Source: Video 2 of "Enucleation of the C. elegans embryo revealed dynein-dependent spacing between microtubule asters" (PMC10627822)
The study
The authors use a genetic method intended to remove both paternal and maternal chromosomes from C. elegans embryos while keeping the centrosomes, in order to study centrosome positioning without a nucleus or spindle.

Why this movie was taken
It is part of the basic description of these embryos. klp-18(RNAi) hermaphrodites (affecting oocyte meiosis) were mated with emb-27(g48ts) males (affecting chromosome segregation in sperm); worms were grown at 25°C and imaged at 18–22°C. One greyscale panel shows three GFP markers together: γ-tubulin (centrosomes), histone H2B (chromosomes) and PH-PLCδ1 (cell membranes). In the first five frames, yellow arrows mark centrosomes and a yellow circle marks polar body material. Each frame is a maximum projection of a spinning-disk, two-photon z-stack (0.5 µm steps), 1 min apart, for 2 h. The clock appears to read h:min, with 00:00 the start of imaging. Scale bar 10 µm.

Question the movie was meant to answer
In an embryo made this way, what happens to the centrosomes, any chromosome signal and the cell membranes over two hours?

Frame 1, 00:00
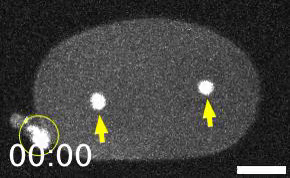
This is a one-cell C. elegans embryo that appears to keep its centrosomes without nuclear chromosomes. Normally the sperm brings DNA and a centriole pair; the centrioles duplicate and recruit maternal γ-tubulin and other pericentriolar material. The two centrosomes then nucleate microtubules, separate along the male pronucleus and become the poles of the first spindle. Here, emb-27 sperm can deliver centrioles without DNA, while loss of the kinesin KLP-18 disrupts the bipolar oocyte spindle, so all maternal chromosomes can be expelled into a polar body. The test is how centrosomes move, and whether they duplicate and the cell divides, without a nucleus or spindle to link them.

Two γ-tubulin-rich centrosomes already sit about 22 µm apart, nearly along the long axis of a roughly 46 µm cell. Each is about 3 µm across, so they have probably matured to a mitosis-like state. No pronucleus or chromosome plate is visible between them, although a little histone hidden within a saturated centrosome could be missed, since all markers share one channel. The bright polar body material at one end, probably the anterior, fits expelled maternal chromatin. No membrane crosses the cytoplasm, so cleavage has not begun. How the centrosomes reached this spacing predates the movie.

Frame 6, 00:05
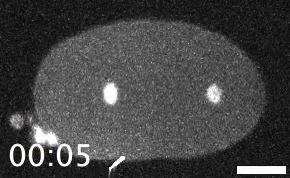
The centrosomes appear to be moving through a mitotic cycle without a spindle, and probably toward mitotic exit. Both round γ-tubulin masses stretch crosswise to the line joining them, the anterior one from about 00:02 and the posterior one a minute or two later, until each is roughly 3 by 4.5 µm. The posterior one then dims and turns mottled. In normal one-cell embryos, pericentriolar material flattens this way and breaks up in anaphase and telophase as microtubules pull it toward the cortex. That is the likeliest reading here, though separation of duplicated centrioles inside each mass could contribute.

Their spacing fluctuates between about 20 and 23 µm. The anterior centrosome shifts about 3 µm inward while the posterior one wavers, bringing the pair almost exactly parallel to the long axis. With no visible chromatin between them, astral microtubules probably hold them apart. The polar body material becomes two-lobed but stays at the cell edge, and no furrow forms.

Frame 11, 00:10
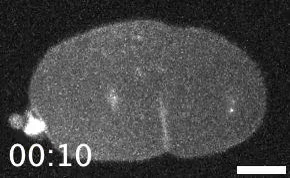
The embryo has begun cytokinesis without a visible spindle, so its cell cycle is evidently running on into mitotic exit. Shallow notches appear on both flanks by 00:07. From 00:08 one side dominates, and its PH-PLCδ1-marked membrane reaches roughly 11 µm inward by 00:10, still short of crossing the cell. One-sided ingression also occurs in normal embryos. The furrow forms between the centrosomes, slightly posterior to the cell's middle. With no chromatin visible between the asters, they probably position the RhoA-driven actomyosin ring themselves, as asters can in other C. elegans work.

Both centrosomes lose γ-tubulin, the posterior one ahead, until only faint patches and one small posterior spot remain. This supports pericentriolar material disassembly as mitotic kinase activity falls; the spot may mark material retained around a centriole. Meanwhile their spacing grows from about 21 to 24 µm, mainly because the posterior centrosome moves outward, consistent with stronger posterior cortical dynein pulling. The polar body material stays outside the cytoplasm.

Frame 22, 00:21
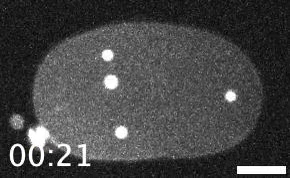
The embryo fails cytokinesis but carries on its centrosome cycle, becoming a single cell with four centrosomes. The PH-PLCδ1-marked furrow reaches about 18 µm inward by 00:12, stalls short of crossing, breaks into faint puncta by 00:16 and is gone by 00:17. Asters can start a furrow, but completion probably fails because there is no spindle midzone to supply centralspindlin; C. elegans embryos lacking centralspindlin also form furrows that depend on aster position (PMC9799973).

Each old centrosome leaves two γ-tubulin dots, resolved anteriorly at 00:11, about 1.2 µm apart inside the dispersing mass, and posteriorly by 00:14. This fits centrioles separating as cortical forces pull apart the old pericentriolar material, as in normal mitoses (PMC3722485). By 00:17 each pair is about 10 µm apart, perhaps because no nucleus tethers them. All four then accumulate γ-tubulin, reaching roughly 2–3 µm, which suggests maturation for another mitosis without visible chromatin.

With the partition gone, one posterior centrosome apparently joins the anterior group between 00:17 and 00:19, leaving a three-to-one distribution. Exact identities are uncertain at this sampling.

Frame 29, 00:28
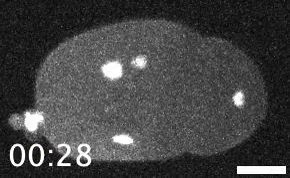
The undivided cell is leaving its second mitosis-like state and beginning another cleavage about 20 minutes after the first, so its cycle keeps running without visible chromosomes. By 00:28 shallow notches indent both flanks, well posterior of the middle, between the three anterior centrosomes and the lone posterior one. This supports asters positioning the cortical contractile machinery.

The γ-tubulin masses again change shape before furrowing. From 00:26 the centrosome beside the lateral cortex flattens parallel to it, reaching about 4 by 2 µm; the posterior one elongates by 00:28. Cortical pulling on weakening pericentriolar material is the likeliest cause.

The smallest centrosome appears to wander: it overlaps its larger neighbour at 00:23, lies near the lateral one at 00:24, then returns, though overlap leaves its identity uncertain. With no spindle to tether it, competing aster and cortical forces probably move it. It is dim by 00:26 while the others remain bright, so γ-tubulin loss is uneven even in shared cytoplasm.

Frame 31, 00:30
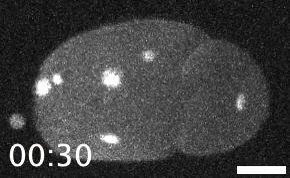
The embryo is now partitioning off its posterior end. From the notch on one flank, PH-PLCδ1-marked membrane curves roughly 8 µm inward by 00:30, while the opposite flank forms a shorter cleft. The new compartment would take only the lone posterior centrosome, leaving three anteriorly, but no continuous membrane is visible between the two sides, so closure is unproven.

Pericentriolar material disassembly continues unevenly: the posterior γ-tubulin mass thins and dims, the smallest one fades, and the large anterior one becomes ragged. The smallest also separates from the large one, from about 6 to 9 µm, probably because cortical or cytoplasmic pulling is unopposed by a spindle.

The bright polar body material slides about 7 µm around the anterior surface, while a fainter body outside stays put. The lateral centrosome shifts about 2.5 µm in the same rotational sense, so actomyosin-driven cortical flow or rotation during cytokinesis probably carries both. In this projection, the polar body's apparent overlap with cytoplasm does not show re-entry.

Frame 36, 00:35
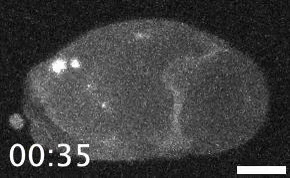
The embryo now appears to partition itself without visible chromosomes: by 00:32 PH-PLCδ1-marked membrane spans the cell in projection, and at 00:35 it persists as a thick, bent boundary. This goes beyond the first furrow, which stalled, though full closure and stability remain unproven. Opposed asters may suffice to drive the contractile ring this time.

The γ-tubulin masses disperse as expected at mitotic exit. The posterior and lateral ones fade almost completely by 00:34, while the smallest moves about 4 µm to the cortex and thins. The large anterior mass elongates, then resolves into two dots that separate from about 2.5 to 5 µm between 00:33 and 00:35. Separated centrioles are the likeliest cause, so the centrosome cycle continues; similar pairs may lie below detection elsewhere.

The anterior surface flattens, protrudes at 00:33, and by 00:35 forms a dim lobe outside an inner boundary, probably a bleb driven by cortical contractility. The polar body material slides about 6 µm by 00:32, then stops, still bright while the centrosomes fade.

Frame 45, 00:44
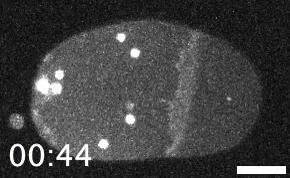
The embryo now behaves as two compartments, and its anterior cell is preparing for a third mitosis with about six centrosomes. Each of its three old centrosomes has apparently yielded a pair, supporting the centriole-separation reading. The foci reaccumulate γ-tubulin from about 00:38, and by 00:44 five are bright and roughly 2 µm wide, while one near the middle stays faint. The pair first resolved at 00:35 separates from about 5 to 17 µm, one member ending beside the polar body material. The pair left by the smallest centrosome, on the flank opposite the old lateral one, resolves only at 00:41–00:42 and is still about 4.5 µm apart. The lateral centrosome's products are harder to assign: one bright focus stays on its flank, and the faint middle focus, about 10 µm away, is its likeliest partner. With no nucleus to tether them, asters probably spread by mutual repulsion and cortical pulling.

The posterior compartment shows one dim focus, visible from 00:42. Normal P1 cells also lag AB, so cell-cycle asymmetry may persist without chromosomes, although the faint anterior focus shows that recruitment varies within one cytoplasm too.

The PH-PLCδ1-marked boundary persists and straightens, unlike the first furrow. The anterior lobe is reabsorbed by about 00:42 and the flank notch smooths by 00:44, fitting relaxing cortical contractility and the two cells pressing together.

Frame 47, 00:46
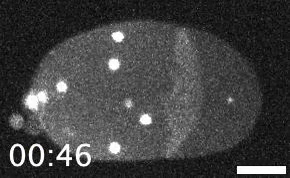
The anterior cell holds its centrosomes in a mature, mitosis-like state without furrowing. Five stay bright, so wholesale γ-tubulin disassembly has not begun, although the outermost one on the flank of the close pair is slightly elongated. The anterior end tapers as a dim lobe pushes out by 00:45, probably a bleb, while the two-lobed polar body material slides about 4 µm around the surface. Similar shape changes accompanied the previous mitotic exit, but with no notch and no dispersal a lobe alone does not show that exit has started.

Centrosomes move several micrometres per minute. Two on the opposite flank, probably from different old centrosomes, close from about 7.5 to 3 µm, then reopen to 8.6 µm, possibly exchanging places. Shifting microtubule forces, unconstrained by a spindle, probably drive this.

The membrane boundary broadens and blurs but still spans the cell. Tilting or bulging is likelier than regression, though opening cannot be excluded. The posterior focus remains small, so its lag persists.

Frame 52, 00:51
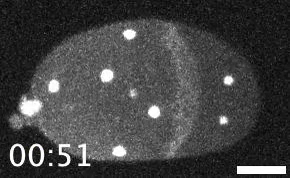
The posterior cell now reveals a centrosome pair, bringing the total to about eight: each of the four centrosomes from the previous cycle seems to have yielded two. A second γ-tubulin focus appears at 00:47. The two sit 2–4 µm apart at 00:48–00:49, then separate to about 8 µm while both brighten to nearly 2 µm across. They mature several minutes after the anterior set, strengthening the case that P1-like cell-cycle lag persists without visible chromosomes. The brighter focus switches sides at 00:49, so they either swapped places or recruited γ-tubulin unequally.

The anterior cell still has five bright centrosomes and one faint one. By 00:51 those nearest the flanks and anterior cortex flatten parallel to it while inner ones stay round, fitting cortical pulling and possibly the approach of mitotic exit. No furrow has formed; anterior lobes come and go, probably as blebs.

The PH-PLCδ1 boundary persists, bowed posteriorly, which favours bulging over regression.

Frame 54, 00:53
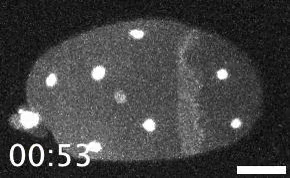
The anterior cell is probably nearing mitotic exit, while the posterior cell's centrosomes are still maturing and separating. The two centrosomes nearest the flanks are stretched along the cortex, one to about 3 by 2 µm, as expected if cortical dynein pulls on softening pericentriolar material. They also slide in opposite directions: one moves about 5 µm anteriorly, mostly in the last minute, the other about 1.5 µm posteriorly. The polar body material does not follow the same rotational sense, so local microtubule forces explain this better than whole-cell rotation.

The faint anterior focus grows diffuse and mottled, reaching over 2 µm. This resembles early pericentriolar dispersal, though a weakly recruiting centrosome or some histone cannot be excluded in one channel.

The posterior pair spreads from about 8 to 10 µm and evens out in brightness, so unequal recruitment was transient. The PH-PLCδ1 boundary sharpens into a thin line spanning the cell at 00:52, then bends and broadens, supporting a persistent partition that tilts and flexes. No new furrow is visible.

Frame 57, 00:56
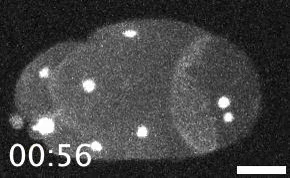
The anterior cell is probably starting its third mitotic exit and attempting another cleavage, about 27 minutes after the second furrow began. By 00:55 a flank notch has formed and a faint, membrane-like arc curves from it toward the polar body material; both sharpen by 00:56. Unlike the earlier blebs, the bulging end contains a centrosome, so a furrow between asters is plausible; a large contractility-driven lobe remains possible. The polar body material lies about 3 µm farther inward in projection while its fainter companion stays put, which fits the lobe bulging around it rather than re-entry.

Pericentriolar dispersal is uneven: the mottled anterior focus vanishes by 00:56 and the anterior-most centrosome shrinks, while the others stay bright.

The posterior pair closes from about 10 to 8 µm by 00:55, then abruptly to 3 µm. Without a spindle, nothing fixes their spacing, although separation in depth may be hidden. The PH-PLCδ1 boundary now bows anteriorly, perhaps because the posterior cell rounds up in mitosis or anterior pressure falls. Toward one flank it widens to a band nearly 8 µm across, so the partition probably slopes steeply there and the two cells overlap in depth.

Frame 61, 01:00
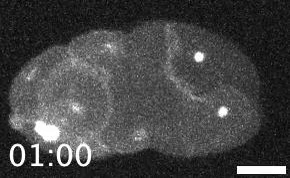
The anterior cell is completing its third mitotic exit and furrowing in several places at once. Its γ-tubulin foci turn ragged from 00:57–00:58, then fade to faint, mottled or elongated patches by 01:00. Meanwhile, the earlier flank notch extends into a PH-PLCδ1-marked arc that by 01:00 curves around one central centrosome. New notches also form on both flanks nearer the cell's middle. This favours true furrowing over a bleb, probably because several asters pattern cortical contractility. No separated anterior compartments are yet proven.

The posterior cell keeps both centrosomes compact and bright, so its mitotic state lags despite the anterior exit. Its pair springs from about 3 to 11 µm apart in one minute, then stays near 11–13 µm, consistent with astral repulsion or cortical pulling.

The older boundary does not stay intact in view. Its sharp edge kinks and by 01:00 runs backward between the two posterior centrosomes, while no edge is traceable in front of one of them, where the cytoplasm now looks as bright as the anterior cell's. Either the sloping anterior cell overlies that centrosome, or this part of the partition has opened. The centrosome's continued mitotic state favours overlap, but isolation of the two cytoplasms is uncertain. The polar body material remains bright at the anterior edge.

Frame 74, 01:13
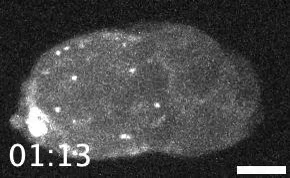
The anterior cell fails its third cleavage but carries on duplicating centrosomes. By 01:06 a PH-PLCδ1-marked furrow spans the embryo's middle in projection, with another partition in front of it. The front one is lost by 01:09; the middle one shrinks to flank remnants by 01:11 and disappears by 01:13, as the notches smooth. Spanning the cell therefore does not guarantee a sealed division. Probably, as at the first cleavage, asters start furrows that lack midzone support to finish.

One anterior γ-tubulin mass leaves two dots about 1.7 µm apart at 01:02. Small foci return from 01:09, and about ten, mostly ≤1 µm, are visible by 01:13, close to the twelve expected from six. One moves roughly 3 µm posteriorly beyond the vanished furrow, fitting a shared cytoplasm.

The posterior pair begins to dim at 01:02 and disperses by about 01:07, some six minutes after the anterior set, and has not clearly regrown. Throughout 01:01–01:06 a membrane runs back between the two posterior centrosomes, and a faint one returns from the far flank by about 01:03. The posterior cell may be starting to cleave between its asters, or the older boundary has simply folded. A new posterior flank notch from 01:11 fits delayed cytokinesis there. The membranes are faint by 01:13, so their integrity is uncertain.

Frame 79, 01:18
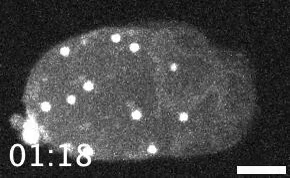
The embryo is preparing for a fourth mitosis-like state without visible chromosomes, and the anterior set of six centrosomes now seems to have doubled to twelve. Foci that were ≤1 µm at 01:13 take on γ-tubulin synchronously, and by 01:18 eleven are bright, most nearly 2 µm across, and one is faint. A close pair near one flank separates from about 1 to 7 µm by 01:16, closes to 3 µm, then reopens to 7–8 µm. Separated centrioles followed by competing astral forces probably explain this.

The older PH-PLCδ1 boundary sharpens again at 01:14–01:16, so its faintness at 01:13 did not mean it had gone. Yet one focus jumps about 5 µm posteriorly past it by 01:17, and another moves about 5 µm to its posterior edge. They may overlie it in projection or have passed through a gap.

Faint membrane lines cross the posterior region beside the persistent notch, consistent with delayed cleavage there. The old posterior pair shows no clear regrowth, which fits its lag.

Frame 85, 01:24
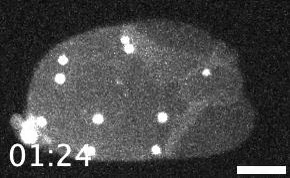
The embryo stays in its fourth mitosis-like state while a posterior compartment is walled off, apparently with no mature centrosome inside. From 01:19 a PH-PLCδ1-marked membrane sharpens, and by 01:23 it curves from one flank to a notch at the posterior surface. This fits delayed cleavage of the posterior cell, although it meets the flank about where a membrane stood at 01:09, so part of the older boundary may have sharpened again. Closure is unproven, and centrosomes with little γ-tubulin could be missed.

The remaining γ-tubulin masses stay round and bright with no new anterior furrow, so mitotic exit has not begun, nearly 30 minutes after the third furrow started. The cycle is probably lengthening.

Resolved foci drop from eleven to ten: two anterior centrosomes merge in projection at 01:20 and do not reappear as two bright foci. Clustering, persistent overlap or γ-tubulin loss could explain this; a faint dot nearby at 01:21 keeps the last possible. A flank pair closes from about 7 to 2 µm in the last minute, so spacing remains unconstrained.

One centrosome beyond the older boundary returns about 4 µm anteriorly, while the smallest moves 6–7 µm posteriorly. The front part of that boundary is now diffuse, so a gap or projection overlap remains plausible.

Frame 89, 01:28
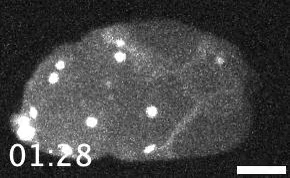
The anterior cell is probably entering its fourth mitotic exit and attempting another cleavage. Paired flank notches appear by 01:28, about 33 minutes after the third furrow began. Earlier gaps were roughly 20 and 27 minutes, so the cycle still runs without visible chromosomes but is slowing. The notches lie between an anterior group of five centrosomes and five farther back, which again fits asters patterning cortical contractility, though no membrane yet crosses there.

Centrosome changes accompany furrowing. From 01:27 the one beside the polar body material stretches along the cortex, as does the one near the posterior boundary by 01:28, while inner ones stay round, so cortical pulling is likely. The posterior-most centrosome moves nearly 4 µm toward the posterior cortex and becomes dim and mottled, suggesting uneven γ-tubulin loss has begun.

The PH-PLCδ1-marked boundary of the posterior compartment sharpens, then straightens as its surface notch smooths, supporting a persistent partition. No γ-tubulin focus appears inside, although closure remains unproven.

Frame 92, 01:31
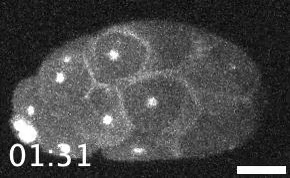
The anterior cytoplasm is in its fourth mitotic exit and is cleaving around individual centrosomes, without visible chromosomes. A PH-PLCδ1-marked arc forms around a flank centrosome at 01:29. By 01:30 another membrane runs from that flank toward the deepening opposite notch, and by 01:31 rounded outlines roughly 13 and 16 µm across surround one bright centrosome each. A short, hooked membrane also curves above a third. Furrows probably form where neighbouring asters meet, so each aster claims its own territory. Closure is unproven, and the third cleavage's spanning membranes regressed.

Pericentriolar material disperses alongside. The cortical centrosome beside the flank compartment thins at 01:29 and is lost as a distinct focus by 01:30, the posterior-most shrinks to a faint dot, and the rest become smaller and ragged. One anterior centrosome moves about 3 µm toward the new partition. The older posterior boundary blurs and bends, probably deformed by the neighbouring contractions, so its integrity is again uncertain.

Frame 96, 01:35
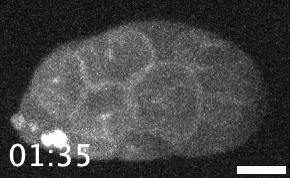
The anterior cytoplasm is dividing into a cluster of cell-like compartments as it completes its fourth mitotic exit. The hooked membrane lengthens by 01:32, and by 01:33 PH-PLCδ1 outlines most of a third compartment around its own centrosome. At 01:34 a fainter curve begins to enclose an anterior one. Rounded arcs straighten into shared borders meeting at three-way junctions, as when neighbouring cells press or adhere together. The flank notches smooth by 01:35; that preceded regression in the third cleavage, but here internal membranes persist. Full closure and stability remain unproven.

Pericentriolar material disperses within about three minutes, faintest first in the central compartment (by 01:34). The flank and third masses elongate as they dim, consistent with cortical pulling, but no centriole pair is resolved yet.

The polar body material slides about 6 µm around the surface, mostly between 01:33 and 01:34, exposing its fainter companion. Similar slides accompanied earlier contractile phases, so cortical flow probably drives this one. The posterior compartments still show no bright centrosome.

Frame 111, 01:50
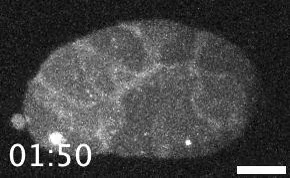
The embryo now keeps several of its cell-like compartments, but some late partitions still fail. The PH-PLCδ1-marked borders around the flank compartment and between the large central and posterior ones last the full 15 minutes, well beyond the third cleavage's furrows, so these are probably true or near-complete divisions. By contrast, the rounded outline in the anterior half at 01:40 and the partition cutting across the large compartment toward its outer surface blur by 01:45 and are no longer traceable by 01:50. Regression is likely, although tilting borders could also vanish in projection.

The centrosome cycle runs slowly: 22 minutes after the fourth furrows began, only one γ-tubulin focus is bright. It lies over the large compartment, is barely visible at 01:40, and grows fairly steadily from 01:44 to just over 1 µm by 01:50. Elsewhere only faint puncta appear. This centrosome may be ahead of its neighbours because separated cytoplasms keep their own time, but one leader, with others possibly deeper in the embryo, does not show a general loss of synchrony. Dwindling maternal supplies could also slow recruitment.

The polar body material repeatedly dims and rebrightens, probably by leaving the imaged depth, so this does not indicate chromatin loss.

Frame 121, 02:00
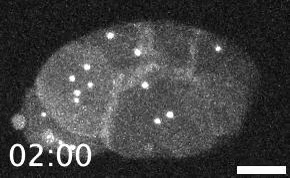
The compartments enter another mitosis-like state, with centrosomes still duplicating and maturing without visible chromosomes. γ-tubulin puncta, faint at 01:51–01:53, brighten in several compartments within about five minutes from 01:55, so the compartments share roughly the same timing. In the flank compartment, which formed around a single centrosome, two foci are about 2.5 µm apart at 01:56 and spread to about 6.5 µm. In the anterior compartment a tight cluster loosens into five foci of about 1 µm, probably centriole separation followed by astral repulsion. A pair in the large compartment opens to nearly 3 µm by 01:58, overlaps at 01:59 and reopens to 3 µm.

Roughly fourteen foci are visible by 02:00. One lies over a posterior compartment, which may therefore not lack centrosomes after all. The precocious focus grows to about 2 µm but is missing at 01:54 and 01:56, returns at 01:55 and 01:57, and is absent from 01:58. Such all-or-none changes suggest that it moves in and out of the imaged depth, not that it disperses.

PH-PLCδ1-marked borders persist around the large and anterior compartments, the latter rounding up, which supports lasting partition. A posterior compartment also rounds from 01:51, as the embryo's posterior surface briefly bulges, probably a contractile bleb; its outline fades by 02:00, possibly because it leaves the imaged depth. Several compartments hold multiple centrosomes, so centrosome duplication has outpaced cell division.

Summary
Centrosomes in this embryo repeatedly recruit γ-tubulin, disperse it and multiply, while their asters probably pattern cortical furrows, all without visible cytoplasmic chromosomes. At 00:00 one cell holds two mature centrosomes about 22 µm apart. Their γ-tubulin disperses at about 00:05–00:10 as a one-sided furrow enters, but that furrow is gone by 00:17 and four centrosomes mature in a shared cytoplasm. A second furrow, from 00:28, spans the cell by 00:32 and leaves a posterior boundary that spans the cell until about 00:59. It then kinks so that its sharp edge runs between the two posterior centrosomes, and its integrity becomes uncertain. About eight centrosomes are present by 00:51–00:53, with the posterior pair lagging. The third anterior cleavage starts near 00:55, spans the embryo, and regresses by 01:13. Eleven bright foci and one faint one mature by 01:18. From 01:28 the fourth cleavage carves compartments around individual centrosomes, and several borders persist. By 02:00 about fourteen foci are visible, several sharing one compartment. Without a spindle, centrosome spacing fluctuates by micrometres per minute, probably through astral and cortical forces.

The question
The movie answers partly. For centrosomes the answer is clear: they separate, move and multiply through repeated cycles, from two (00:00) to four (00:21), about eight (00:53) and about twelve to fourteen (01:18, 02:00), although projection overlap makes later counts approximate. For membranes it is fairly clear: furrows form repeatedly, but some regress (00:12–00:17, 01:06–01:13) while others last (00:32 to about 00:59, and 01:35–02:00). Sealing is not proven. For chromosomes it is weaker but consistent: the bright, chromatin-like signal stays in polar body material at the surface, and no nucleus or chromosome plate appears, whereas a control embryo with the same markers shows bright nuclei and metaphase plates in every cycle. Because all markers share one channel, small chromatin amounts near centrosomes could be missed.

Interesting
1. Furrow onsets come about 20, 27 and 33 minutes apart, while the first three rounds in a control embryo of the same study start roughly 18–20 minutes apart. The cycle therefore probably slows without visible chromosomes. Confidence is moderate: this is one embryo, and light damage could contribute. Compare many embryos and controls with a cyclin B reporter, varying light dose.

2. Furrows sometimes persist without a visible spindle, and persistence is commoner late. In a second enucleated embryo of the study, an early furrow also stalls and vanishes before a later one spans the cell. Closer, more numerous asters or smaller compartments might help closure. Persistence is fairly secure, sealing and cause are not. Image single-plane membranes with centralspindlin and myosin markers, test sealing by photoactivating a cytoplasmic dye, and ablate individual asters.

3. The posterior centrosomes mature and disperse minutes after the anterior ones (00:42–01:07). Their dispersal lags by about six minutes, against about three minutes between AB and P1 anaphase in a control. Polarity may time the cycle without chromosomes, although smaller volume or fewer centrosomes could also explain it. Confidence is moderate for the lag and low for its cause, since the boundary around the posterior pair became uncertain near 01:00. Deplete PAR proteins, compare compartments of equal size, and confirm chromatin absence with a separate histone colour.

